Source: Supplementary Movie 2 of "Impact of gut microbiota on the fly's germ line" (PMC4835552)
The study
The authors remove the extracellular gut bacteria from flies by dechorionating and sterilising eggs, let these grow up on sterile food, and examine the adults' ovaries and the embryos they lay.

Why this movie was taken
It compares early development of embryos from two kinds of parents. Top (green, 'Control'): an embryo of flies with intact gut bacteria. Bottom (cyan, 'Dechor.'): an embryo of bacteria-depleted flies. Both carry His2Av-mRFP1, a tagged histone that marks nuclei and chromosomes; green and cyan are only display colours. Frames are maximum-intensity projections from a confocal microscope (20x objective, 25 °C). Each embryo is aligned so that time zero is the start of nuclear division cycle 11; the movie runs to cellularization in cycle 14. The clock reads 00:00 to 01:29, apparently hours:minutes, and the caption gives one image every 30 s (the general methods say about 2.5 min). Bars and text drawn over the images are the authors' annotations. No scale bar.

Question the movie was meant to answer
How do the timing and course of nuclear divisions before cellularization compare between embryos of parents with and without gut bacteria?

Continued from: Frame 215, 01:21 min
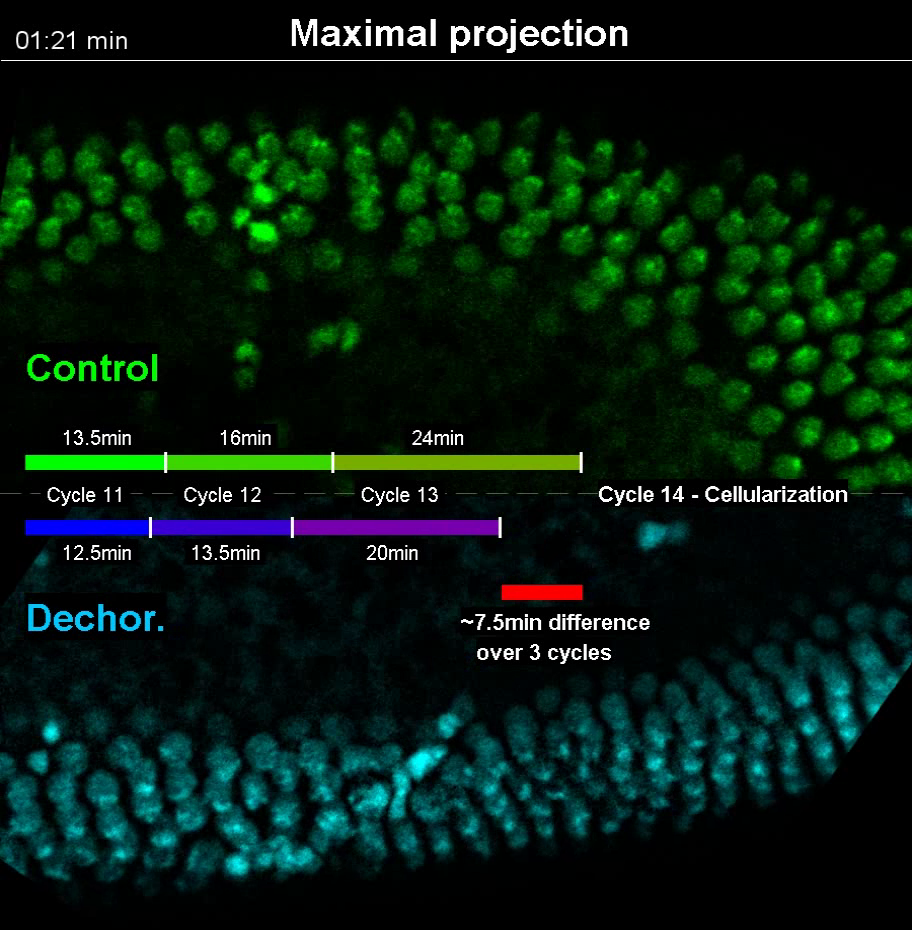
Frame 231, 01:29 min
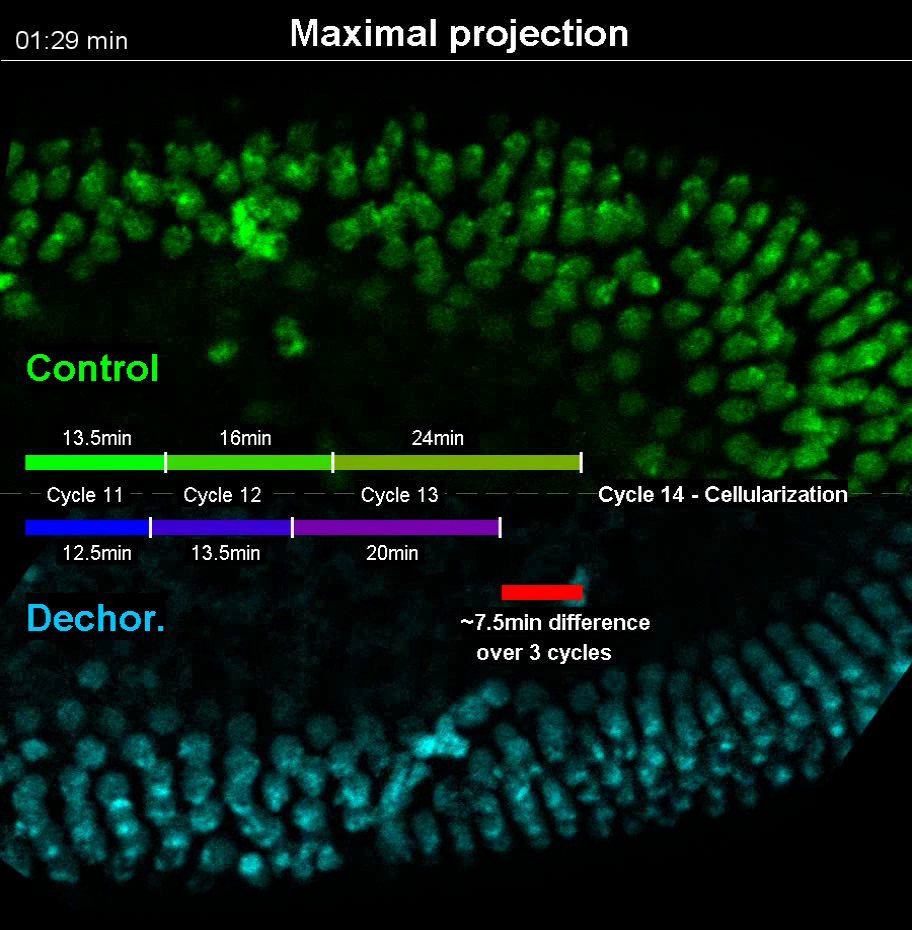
The control's nuclei now elongate along their apical-basal axis, a step that accompanies cellularization. Round to slightly oval at 81 minutes, those around the leading pole become oval by about 85 and rod-like by 89, pointing inward from the surface. Faint nuclei probably seen end-on stay round. In other embryos, microtubule baskets and the lamina protein Kugelkern drive this elongation; the membrane itself remains unseen.

In the bacteria-depleted embryo, the leading half already had rod-like nuclei, fitting its earlier mitosis 13, although stacked nuclei can mimic rods. Its lagging nuclei stay larger and rounder and have not redivided some 45 minutes after mitosis, so this region ends the movie with one mitosis fewer than the leading half, at a spacing like the control's. The boundary string stretches inward while its outer part dims, perhaps squeezed or partly extruded; the control's bright cortical cluster persists.

The leading region thus finished earlier in the depleted embryo, but uneven division along that embryo prevents a general claim of faster cycling from this pair.

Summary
Nuclei in both embryos divide in one shared cytoplasm under maternally supplied control, and mitosis crosses each embryo as a wave, probably of Cdk1 and then APC/C activity, with the leading pole ahead. His2Av shows chromosomes condensing, separating and re-forming as round nuclei. Both embryos develop a phase break. In the control, polar nuclei are already in interphase 13 at 22-25 minutes while their neighbours are in mitosis 12; the main field follows by 29 minutes, and its mitosis 13 anaphase runs from about 45 to 52 minutes. In the bacteria-depleted embryo the break is deeper: the mitosis 12 wave stalls at about 23-27 minutes, leaving the lagging half undivided and stretched chromatin between the halves. The leading half completes mitosis 13 at about 36-40 minutes; the lagging half divides at about 42-44, its first division in some 30 minutes, and not again. Both embryos then enter a long interphase. Some bright, failed-looking control nuclei sink inward from about 60 minutes. Nuclei elongate by 85-89 minutes, as accompanies cellularization, but membranes are unlabelled.

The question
The movie answers this only partly. The authors time cycles 11, 12 and 13 at 12.5, 13.5 and 20 minutes in the depleted embryo and 13.5, 16 and 24 in the control, about 7.5 minutes less in total. The leading end of the depleted embryo is ahead, but by only a minute or two at mitosis 11 and 12; nuclear flow carries the control's most advanced nuclei in and out of view, which exaggerates the contrast. By mitosis 13 the lead is a few minutes. The marked end of cycle 13 matches the depleted embryo's lagging half, which has divided once fewer since time zero than the leading half, so the total may compare different divisions. With one embryo of each kind, the movie cannot show a general effect of parental bacteria on timing or fidelity.

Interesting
First, the depleted embryo's halves make different numbers of divisions. I am confident of that count from time zero, but not of which half is abnormal: lagging nuclei are larger and more widely spaced than leading ones, yet match the control's final size and spacing if the scale is shared. A normal nuclear-to-cytoplasmic ratio could therefore have ended their divisions. Tracking nuclei from cycle 10 in many whole embryos, with a zygotic transcription reporter, would settle the numbering.

Second, chromatin at the depleted embryo's break stretches, persists and later forms an inward string, and nuclei behind it clump and then become large and dim. Nuclei caught where the phase jumps may segregate badly, or local damage may have caused the jump. In heat-stressed embryos, mitotic failures concentrate where nuclei are crowded and cycles delayed [PMC13197460]. Cdk1 and Chk1 sensors with spindle and DNA-damage markers would show which comes first.

Third, the control also has bright and tailed nuclei along its phase break at 35-40 minutes, and partial nuclear fallout later, so faulty division is not unique to depletion. Imaging stress or genetic background could contribute. I am fairly sure of the abnormal nuclei, less of their cause; blind scoring of many embryos at lower light doses would test this.

